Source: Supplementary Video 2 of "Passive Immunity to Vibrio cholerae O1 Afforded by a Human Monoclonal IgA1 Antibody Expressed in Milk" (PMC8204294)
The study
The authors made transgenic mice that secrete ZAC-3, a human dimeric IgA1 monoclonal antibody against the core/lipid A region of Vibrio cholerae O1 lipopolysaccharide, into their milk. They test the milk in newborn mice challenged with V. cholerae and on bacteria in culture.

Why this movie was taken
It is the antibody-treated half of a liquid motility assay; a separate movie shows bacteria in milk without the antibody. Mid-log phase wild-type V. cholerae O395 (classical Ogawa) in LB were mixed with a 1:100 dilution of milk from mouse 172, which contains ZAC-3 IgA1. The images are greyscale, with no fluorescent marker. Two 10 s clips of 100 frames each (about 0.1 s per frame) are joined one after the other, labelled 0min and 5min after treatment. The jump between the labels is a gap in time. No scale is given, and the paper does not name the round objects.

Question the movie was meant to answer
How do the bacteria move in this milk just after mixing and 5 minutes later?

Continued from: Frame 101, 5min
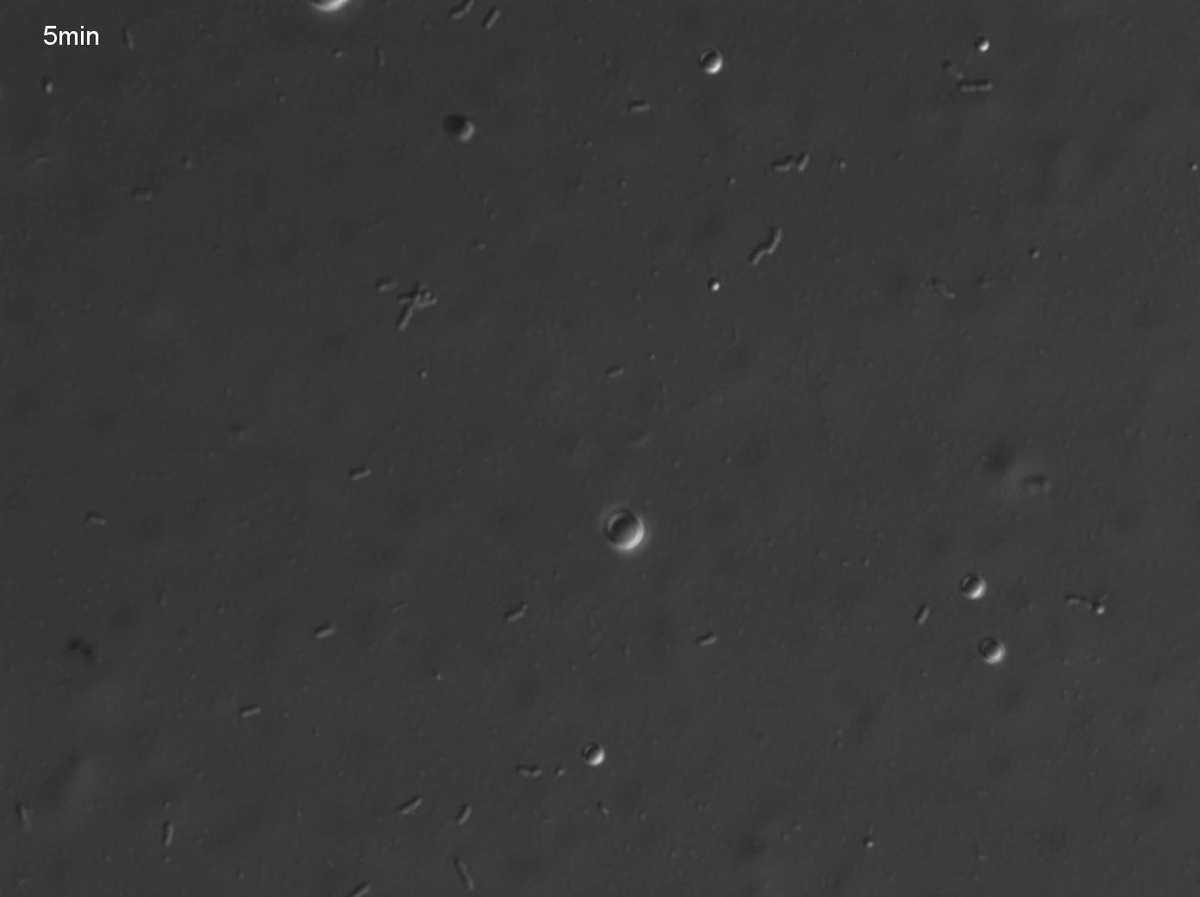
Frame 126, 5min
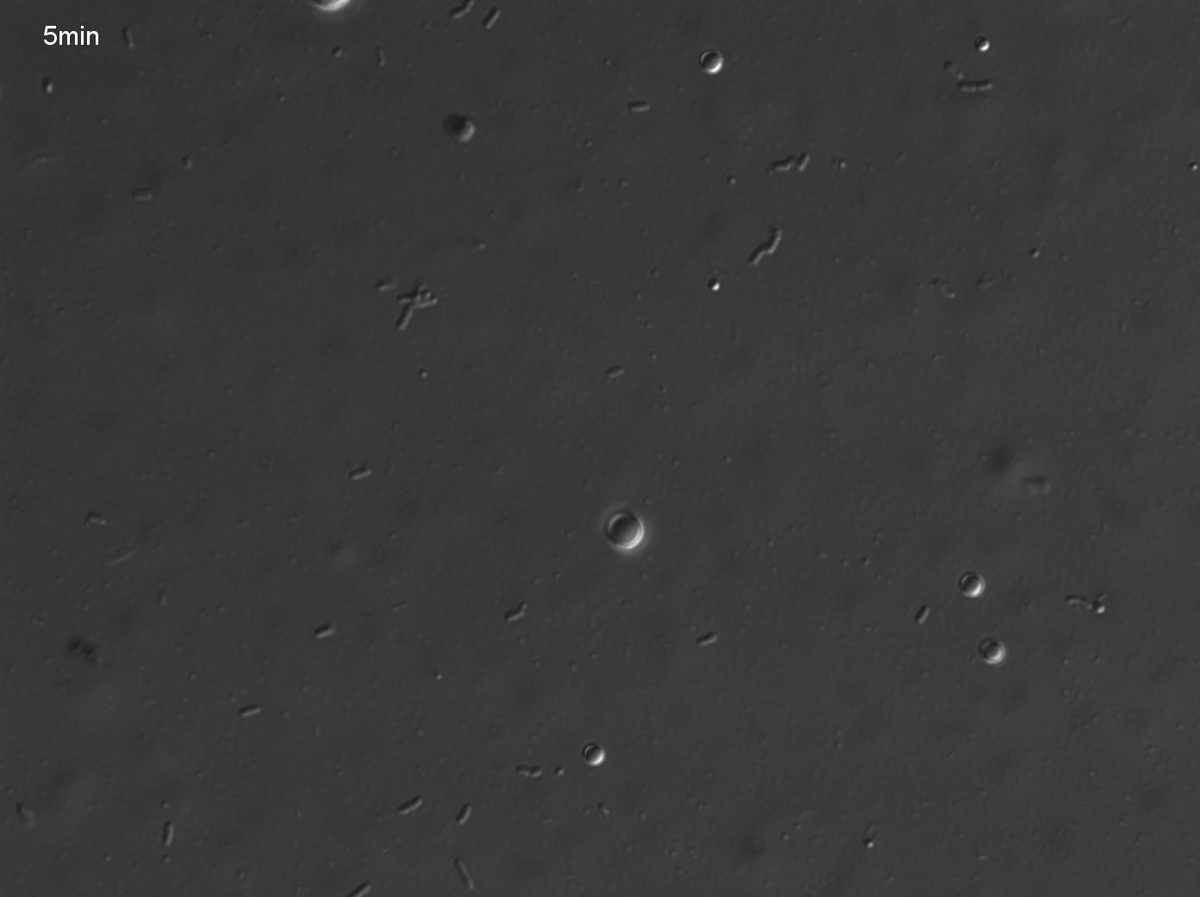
The vibrios show no swimming 5 minutes after mixing either: over about 2.5 s nearly all the sharp rods, the bent chains and the crossed cluster keep their places and angles, so most are probably held along the body. One rod near the edge of the field is held less fully. One end stays fixed while the other turns slowly, by roughly 15 degrees. That is far less than the steady rotation expected of a cell tethered by a working flagellum, and flow or Brownian motion could cause it. The cluster gains and loses no cells, and no member visibly pulls or wriggles, so it could be cross-linked by ZAC-3 or simply stuck to the glass. Sharp fat globules nearby also stay put, so stillness in this plane does not by itself report failed motors.

The loose bodies are more informative. A faint rod, probably a vibrio above the glass, enters at the left and advances along its own axis at two to three body lengths per second. That resembles slow swimming, but a blurred globule nearby drifts the same way about twice as fast, and every other body that can be followed takes the same diagonal course, so passive transport is sufficient. The rod makes no dash or reversal, although weak thrust cannot be excluded.

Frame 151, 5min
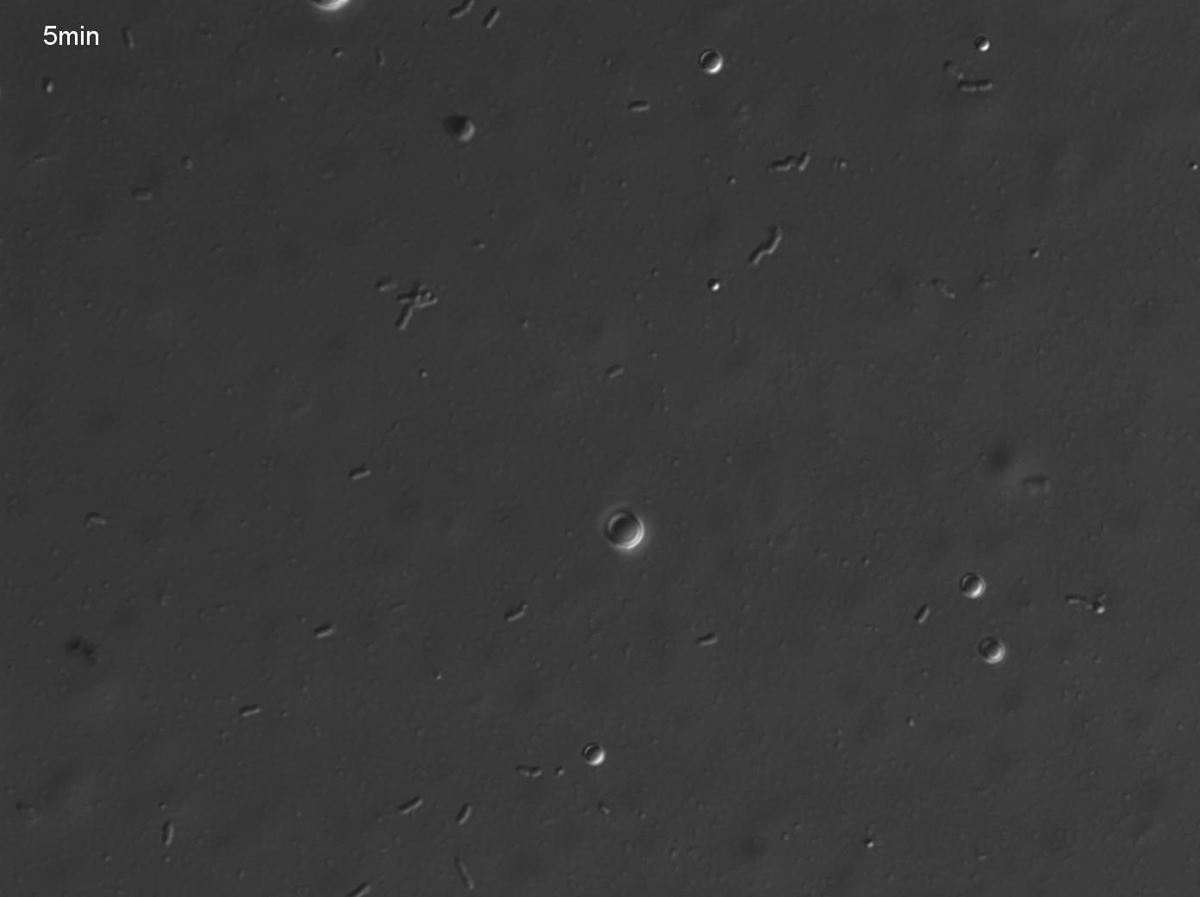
A loose vibrio now shows the clearest sign at 5 minutes of a cell carried without propulsion. The faint rod that entered at the left continues along the stream, tips end-on for about half a second roughly 1 s into this interval, then lengthens again and blurs as it leaves the focal plane. It keeps the common diagonal course and speeds up toward about two-thirds of the globules' pace. A rod tumbling in shear and rising into faster liquid would do this without a motor, although weak thrust cannot be excluded.

A small faint body, perhaps a short vibrio or a tiny fat globule, passes the cluster's downstream side on the same heading at about four rod lengths per second, again roughly two-thirds of the pace of a blurred globule. It too makes no dash or reversal.

The attached single rods, bent chains and crossed cluster are unchanged over this 2.5 s, and no cell joins or leaves the cluster. If ZAC-3 is bridging LPS here, it is not visibly recruiting cells on this timescale. Sparse cells that cannot swim would meet only through drift or diffusion, so slow clump growth would be expected. The rod held at one end turns about 15 degrees further, slowly and in the same sense, which still does not look like a turning motor.

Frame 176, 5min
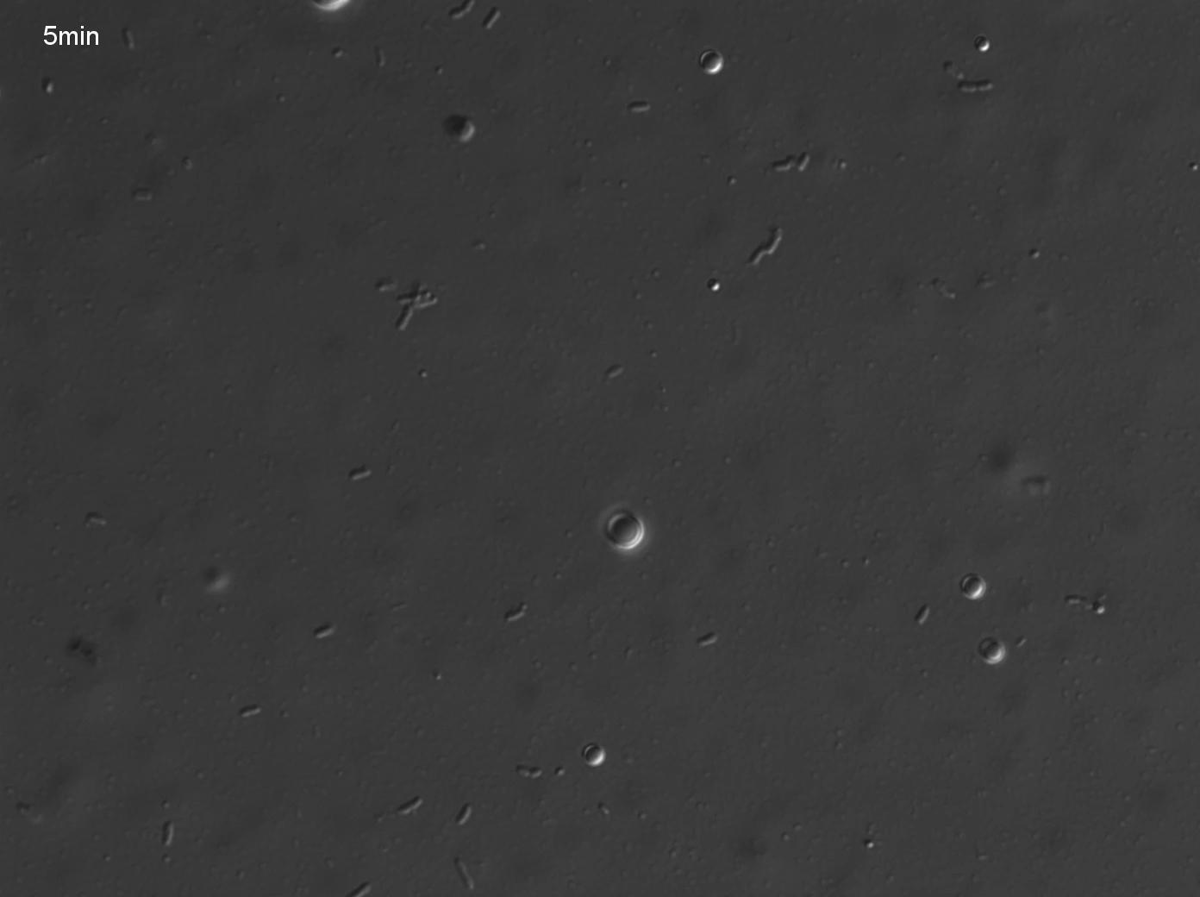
The vibrios on the glass still make no headway over about 2.5 s, and the liquid again supplies the only clear transport. A blurred round body, probably a fat globule, enters at the left and travels diagonally past several single rods at roughly six rod lengths per second. It holds a nearly steady course and pace, as flow would carry it, and becomes more compact, probably as it nears the focal plane. Rods on either side of its path keep their places and angles, so at least those cells are probably attached to the glass rather than suspended at that depth.

A short body, possibly a vibrio, drifts past the lower of the two globules on the right. It covers about two rod lengths per second, some 0.4 of the blurred globule's pace, on the same general heading, and its outline alternates between compact and slightly elongated. Slow flow near the glass could carry and turn a loose cell like this. It shows no dash, and the fat does not capture it.

The rod held at one end has almost stopped turning, so its slow swing was not continuous rotation. The crossed cluster and bent chains gain and lose no cells. The clumping remains limited, and whether ZAC-3 disabled the flagella or the cells simply stuck is still unresolved.

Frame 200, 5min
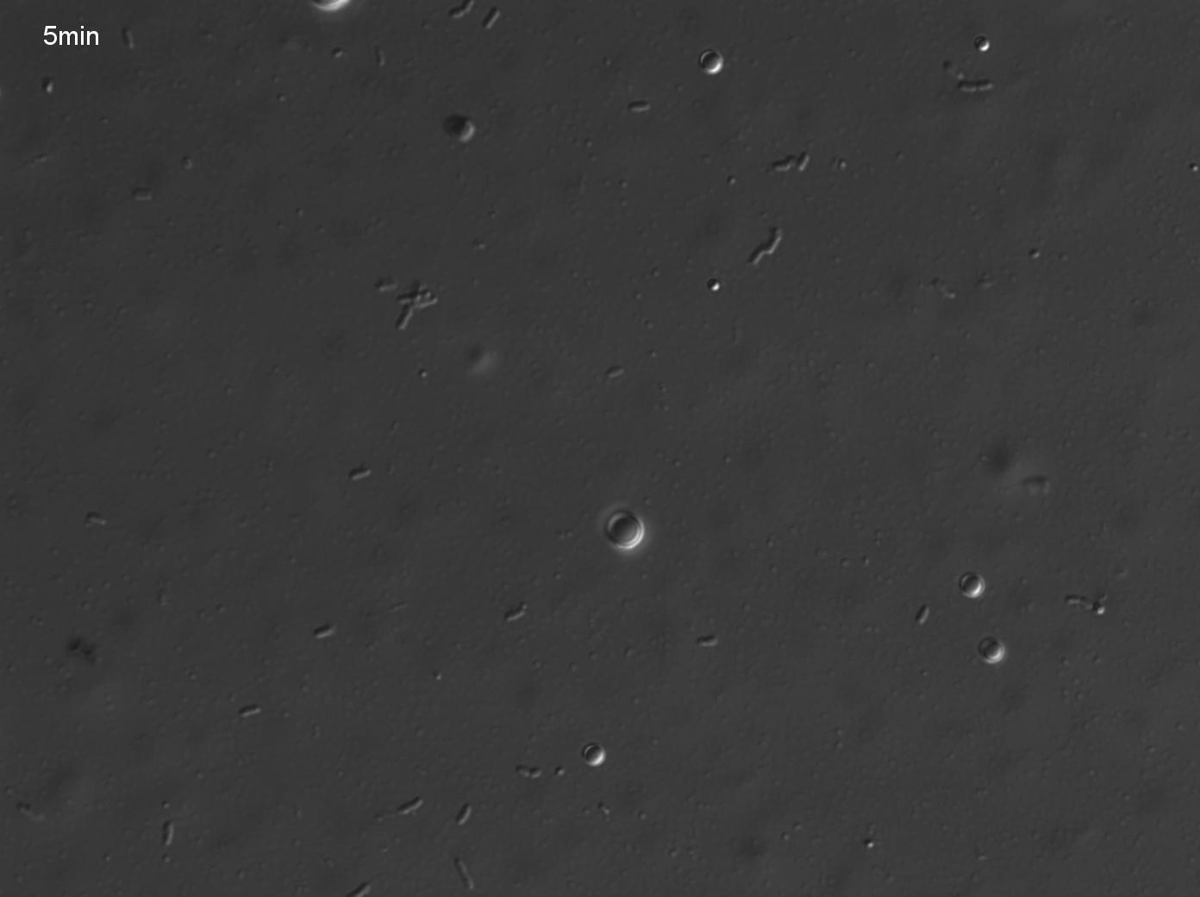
The vibrios on the glass still make no headway in the last 2.4 s, and a rod to the left of the large globule now passes the test used at 0min. The blurred body, probably a fat globule, keeps its diagonal course at roughly six rod lengths per second, crosses this rod, and leaves it at the same place and angle. The rod is therefore probably attached below the stream. The globule stays blurred, so its apparent approach to the focal plane did not continue.

The short body beside the lower right globule moves away downstream at about a third of the blurred globule's speed. It then passes the attached cells at the right without being held, so neither fat nor these cells capture it. Its slow, nearly straight path fits drift close to the glass better than swimming.

The crossed cluster and bent chains are unchanged. At both times, vibrios show no sustained swimming while most stay unclumped. That fits ZAC-3 impairing flagella or envelope without needing large aggregates, but adhesion remains possible, and the untreated-milk movie is needed to decide.

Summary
Vibrio cholerae* swims with one sheathed polar flagellum turned by a sodium-driven motor. ZAC-3 binds LPS core/lipid A, so its four arms could coat the envelope, hinder the flagellum or join cells. In the first 10 s clip (0min), the vibrios were sparse and mostly single, and none clearly swam. Probable fat globules streamed past rods that kept their places, so those rods were probably held on the glass. In the first 2.5 s, one cell left the pole of a two-segment rod and drifted off, and two tumbling rods settled onto the glass. Other loose rods moved downstream at various fractions of the globules' speed. One, followed closely, went from end-on to lying along the flow and back to end-on in about 1.3 s, as expected in shear. In the second clip (5min), probably a different field, most rods were still single, but bent chains and a crossed cluster of perhaps four to six cells were present. The cluster neither grew nor broke up. Loose bodies again shared one course, including a rod that flipped end-on while drifting. One rod, fixed at one end, turned slowly by about 35 degrees and then nearly stopped.

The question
Largely answered for movement, not for mechanism. The vibrios show no sustained swimming just after mixing or 5 minutes later. Every clear drifter keeps close to one shared heading in each clip, with no dash or reversal. In the companion movie of untreated milk, many vibrios at 0min swim curved paths in differing directions, the fastest followed covering roughly eight or nine rod lengths per second. A few curved swimming tracks remain there at 5min, but with few rods in focus, so the later comparison is weaker. The contrast supports an effect of the ZAC-3 milk that is already present at 0min. Most cells remain unclumped, so large-scale agglutination is not needed. This agrees with other work: ZAC-3 IgG stopped over 90% of O1 cells within 5 min [PMC5749738], and antibodies to the O-specific part of LPS blocked swimming at subagglutinating doses [PMC7683404]. The movie cannot show how: attachment to glass could hide working motors, and weak thrust in loose cells is not excluded.

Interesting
First, the cell that hangs briefly at the pole of the two-segment rod and then drifts off shows that a contact seen in one frame need not be a bond. It may have been weakly tethered or only crossing (sure that it leaves, unsure how it was held). Labelled ZAC-3 with a membrane dye, followed in steady flow, would show whether antibody sits at such contacts.

Second, the crossed cluster at 5min is not simply end to end. It could be early cross-linking or cells that were already stuck together (low confidence). Following one field continuously from mixing, with monovalent Fab or control-IgA milk, would test this. In other work, Fab from convalescent patients' IgG bound but no longer inhibited motility, which points to cross-linking [PMC7683404].

Third, the rod fixed at one end swings about 35 degrees over some 5 s and then almost stops. Flow or Brownian motion explains this better than a rotating motor (moderate confidence). Imaging tethered cells without flow, alongside a motor-dead mutant, would show whether motors still turn in ZAC-3.

